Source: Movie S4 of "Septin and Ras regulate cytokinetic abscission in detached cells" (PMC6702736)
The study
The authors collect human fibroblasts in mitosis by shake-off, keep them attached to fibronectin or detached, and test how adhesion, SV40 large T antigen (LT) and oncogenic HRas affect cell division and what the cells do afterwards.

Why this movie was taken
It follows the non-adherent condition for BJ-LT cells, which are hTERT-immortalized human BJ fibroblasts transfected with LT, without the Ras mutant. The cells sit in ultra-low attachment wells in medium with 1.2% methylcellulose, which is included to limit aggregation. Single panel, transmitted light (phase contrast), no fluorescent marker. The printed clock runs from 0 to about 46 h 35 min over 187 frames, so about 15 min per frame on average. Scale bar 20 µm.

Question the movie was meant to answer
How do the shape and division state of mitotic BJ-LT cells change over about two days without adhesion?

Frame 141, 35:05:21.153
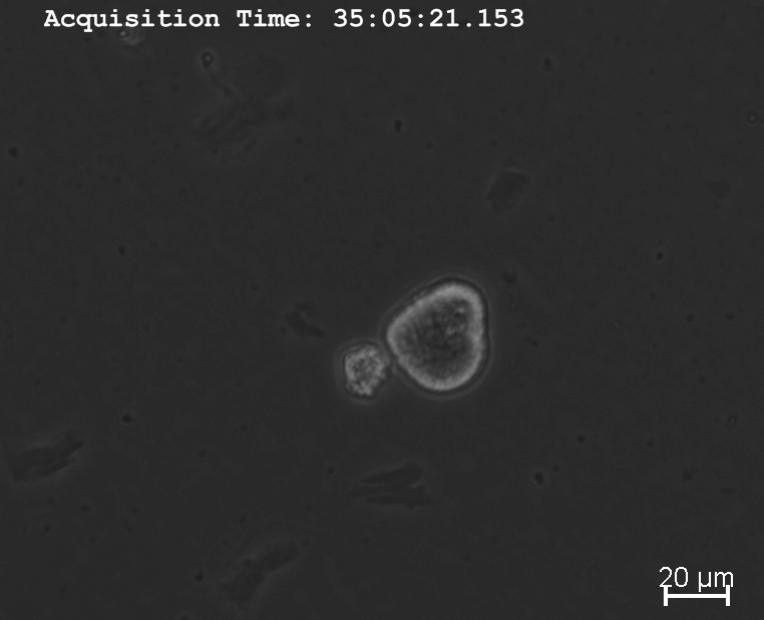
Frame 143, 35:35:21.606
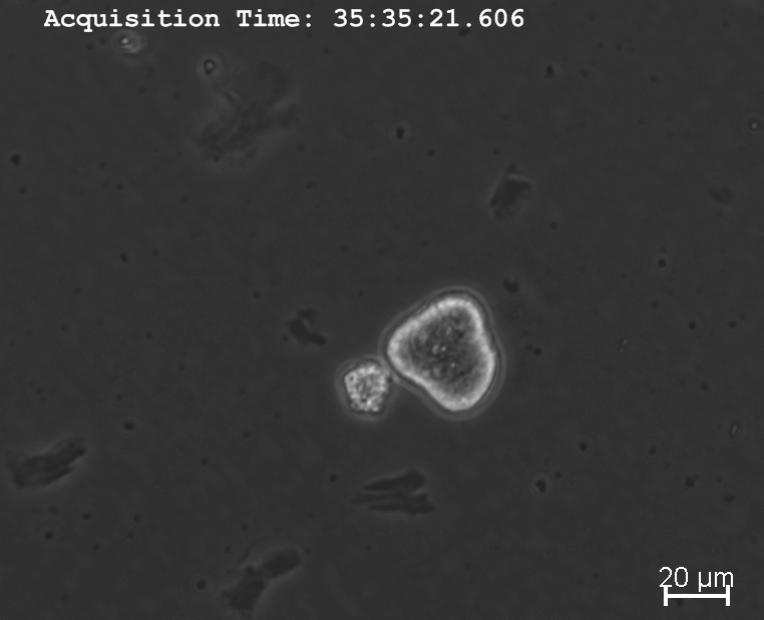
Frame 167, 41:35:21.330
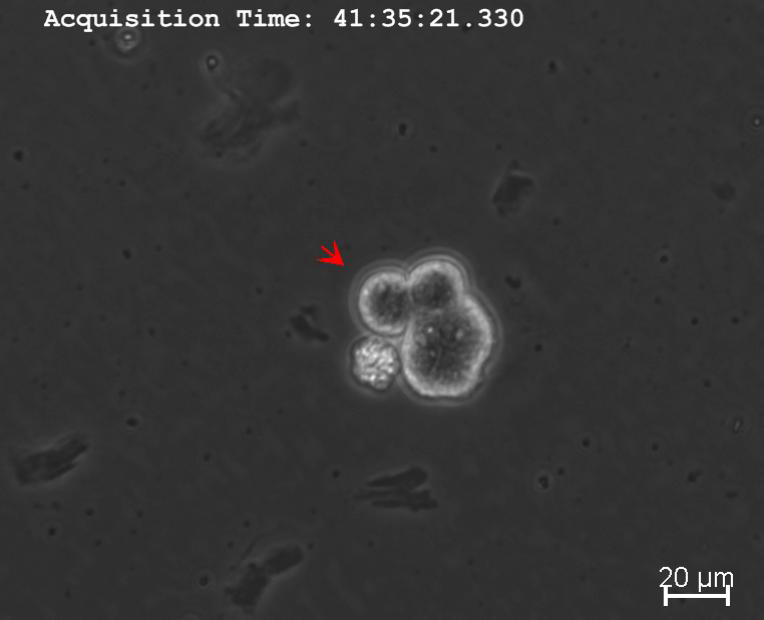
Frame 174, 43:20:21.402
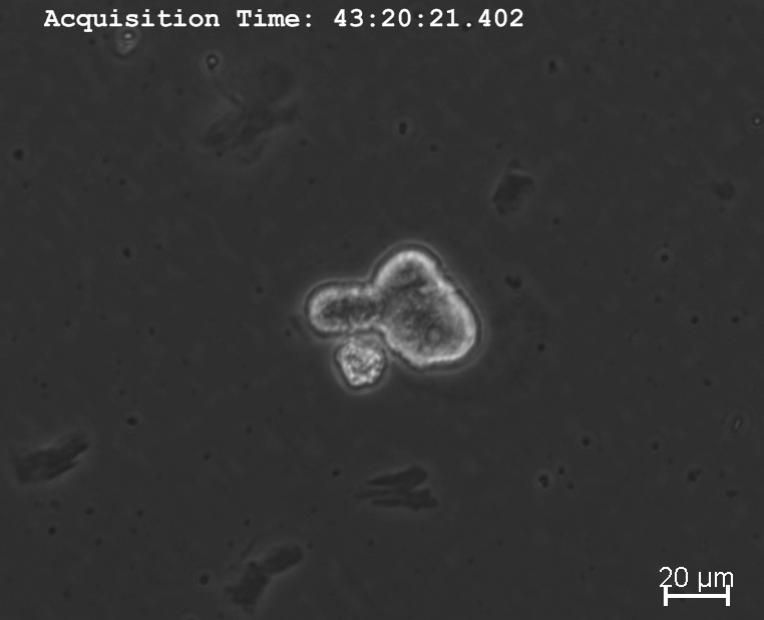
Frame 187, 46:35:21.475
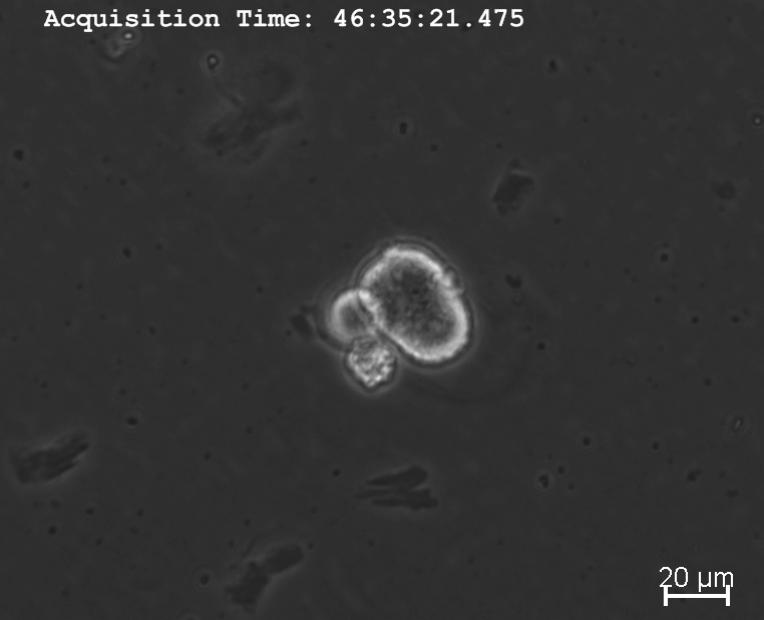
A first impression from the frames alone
One lobe appears to go through mitotic exit while the body it joins does not. Seen: the outer lobe is round at 41:35. The notes record a plate-like bar at 42:05 and elongation with a bar toward each end at 42:20. At 42:35 it is a violently blebbing mass beside a crescent, and by 43:20 a smooth arm. The main body keeps its outline, with no matching blebbing. Established: nuclei sharing cytoplasm usually enter and leave mitosis nearly together. Inference: if this was mitosis, either the lobe's cytoplasm is sealed off or isolated enough to run its own cycle, or the main body exited mitosis without a visible furrow. The first option would make the 'failed division' partly a set of separate cells that stay stuck together. The similar band in the middle lobe at 42:05 leaves room for partial synchrony.

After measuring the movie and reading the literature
One lobe seems to divide before its neighbours
In one clump of floating fibroblast lobes, and in one clump of a second movie, a single lobe appears to go through division while the body attached to it does not visibly split, but neither DNA nor the connection between the lobes was labelled.

The tests that would decide this cannot be run on the file: no DNA label, no membrane or septin label at 42 h, and 15 min between frames. My texture measure and automatic bar search also failed to support the contrast between lobe and main body.

Detached human fibroblasts carrying large T antigen ingress a furrow, do not cut the last bridge, and cycle again. Do the lobes of such a clump divide together?

Seen in this movie, one event in one clump. The arrowed lobe is a smooth sphere at 41:35-41:50, has one dark bar at 42:05, is elongated with a bar toward each end at 42:20, blebs at 42:35, and within the next hour is a smooth arm. Bar contrast rises to 21.5 from 10.5 and 8.3; six main-body windows give 7.5-15.1. The windows were placed by hand. A line in the main mass at 36:35 scores 28.5, so the score alone does not identify chromosomes. If that line is a plate, divisions are spread over hours; if it is a fold or partition, the bar at 42:05 is weaker evidence. The two-bar frame, elongation and blebbing carry the case for mitosis, which is inferred.

The main mass shows no matching blebbing or splitting by eye, but its thickness could hide a plate. The middle lobe's band (14.3) is within the main-body range, so partial synchrony is neither shown nor excluded. In the first round of the same clump I saw no one-lobe event.

Repeat: one event in the one clump examined closely in Movie S5. A lobe rounds at 25:33-25:49 and is two bodies at 26:04, with the partner unsplit. The partner blebs at 25:49, so the offset may be small. That makes two clumps in two movies; I claim no wider group.

Meaning. The finding's first option, a lobe isolated enough to run its own cycle, fits better than a body leaving mitosis without a furrow. Isolation itself is untested: a narrow bridge, a closed one, and separate cells that stick together would look alike. The authors report aggregation and could not analyse septin at 42 h.

In print. The paper reports the second round and eight-nuclei clusters, and arrows 41:20 of this movie; I found nothing on timing between lobes. The nearest paper, from the same laboratory, describes multilobular cycling with phases 'heterogeneous in duration (data not shown)'. Asynchrony among joined germ cells is known in the worm. What remains new is a visible example in detached human fibroblasts: a new case of a known kind.

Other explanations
(1) Separate cells that only stick together, making asynchrony trivial. For: sharp boundaries at f167-168; methylcellulose and the authors' note that BJ-LT aggregates; more than one body at frame 1, one later granular and shrunken. Against: BJ-LT cells in suspension lack midbody ALIX and keep septin between lobes at 24 h, but at 42 h the staining was not analysable. About 0.35, not excluded.
(2) Near-synchronous mitosis of all lobes, only one seen edge-on. For: middle-lobe band 14.3 at f169; thick main mass; blebbing partner in Movie S5. Against: the middle-lobe band is within the main-body range (maximum 15.1); no visible splitting of the main mass at f170-171. About 0.25.
(3) Blebbing without mitosis, or early death. For: blebs and lobes come and go at other times; the f147 line shows that bars can arise elsewhere. Against: bar, two bars, blebbing and smooth recovery in the expected order within about an hour; the dead neighbour looks different. About 0.15.
(4) Focus or display artefact. Against: steady background, non-repeated frames. Below 0.05.
These rivals overlap with the best reading and do not sum to one: rival 1 also gives asynchronous lobes.

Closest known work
Nearest, opened in passages: PMC3741384, same laboratory. Mouse GD25 fibroblasts in suspension become 2-, 4- and 8-lobed with midbodies between lobes, keep cycling, and have phases 'heterogeneous in duration (data not shown)'; methylcellulose presses lobes together. Same: multilobular cycling without completed cytokinesis. Left as new: a frame-by-frame example of one lobe apparently dividing out of step with the body it touches, in human BJ-LT cells.
PMC9669650 (opened in passages): germ cells joined by bridges are often synchronous, but adjacent mitotic cells in the adult C. elegans syncytial gonad divide asynchronously. Same: joined cells out of step. Differs: developmental germline bridges.
PMC5823655 (abstract only): tension-induced separation of human fibroblasts after suspension; no lobe timing in the abstract.
PMC7594744 (abstract only): stem-cell sisters stay bridged long after division; no asynchrony of mitosis stated in it.

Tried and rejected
Automatic dark-bar search over all frames: mostly gaps between bodies; f169 not in its top 30. Texture of lobe versus main body: did not discriminate. Outline area: includes the dead neighbour and follows folding. Lower lobe at f164-166 (dark bar at its neck) and late lobe at f185-187 (12.3 and 13.7) as further mitoses: not counted, since septum, focus or overlap explains them equally well. The f147 line as a second mitosis: left open. First-round search in the main movie, f83-99: no one-lobe event. Literature searches gave no closer match.

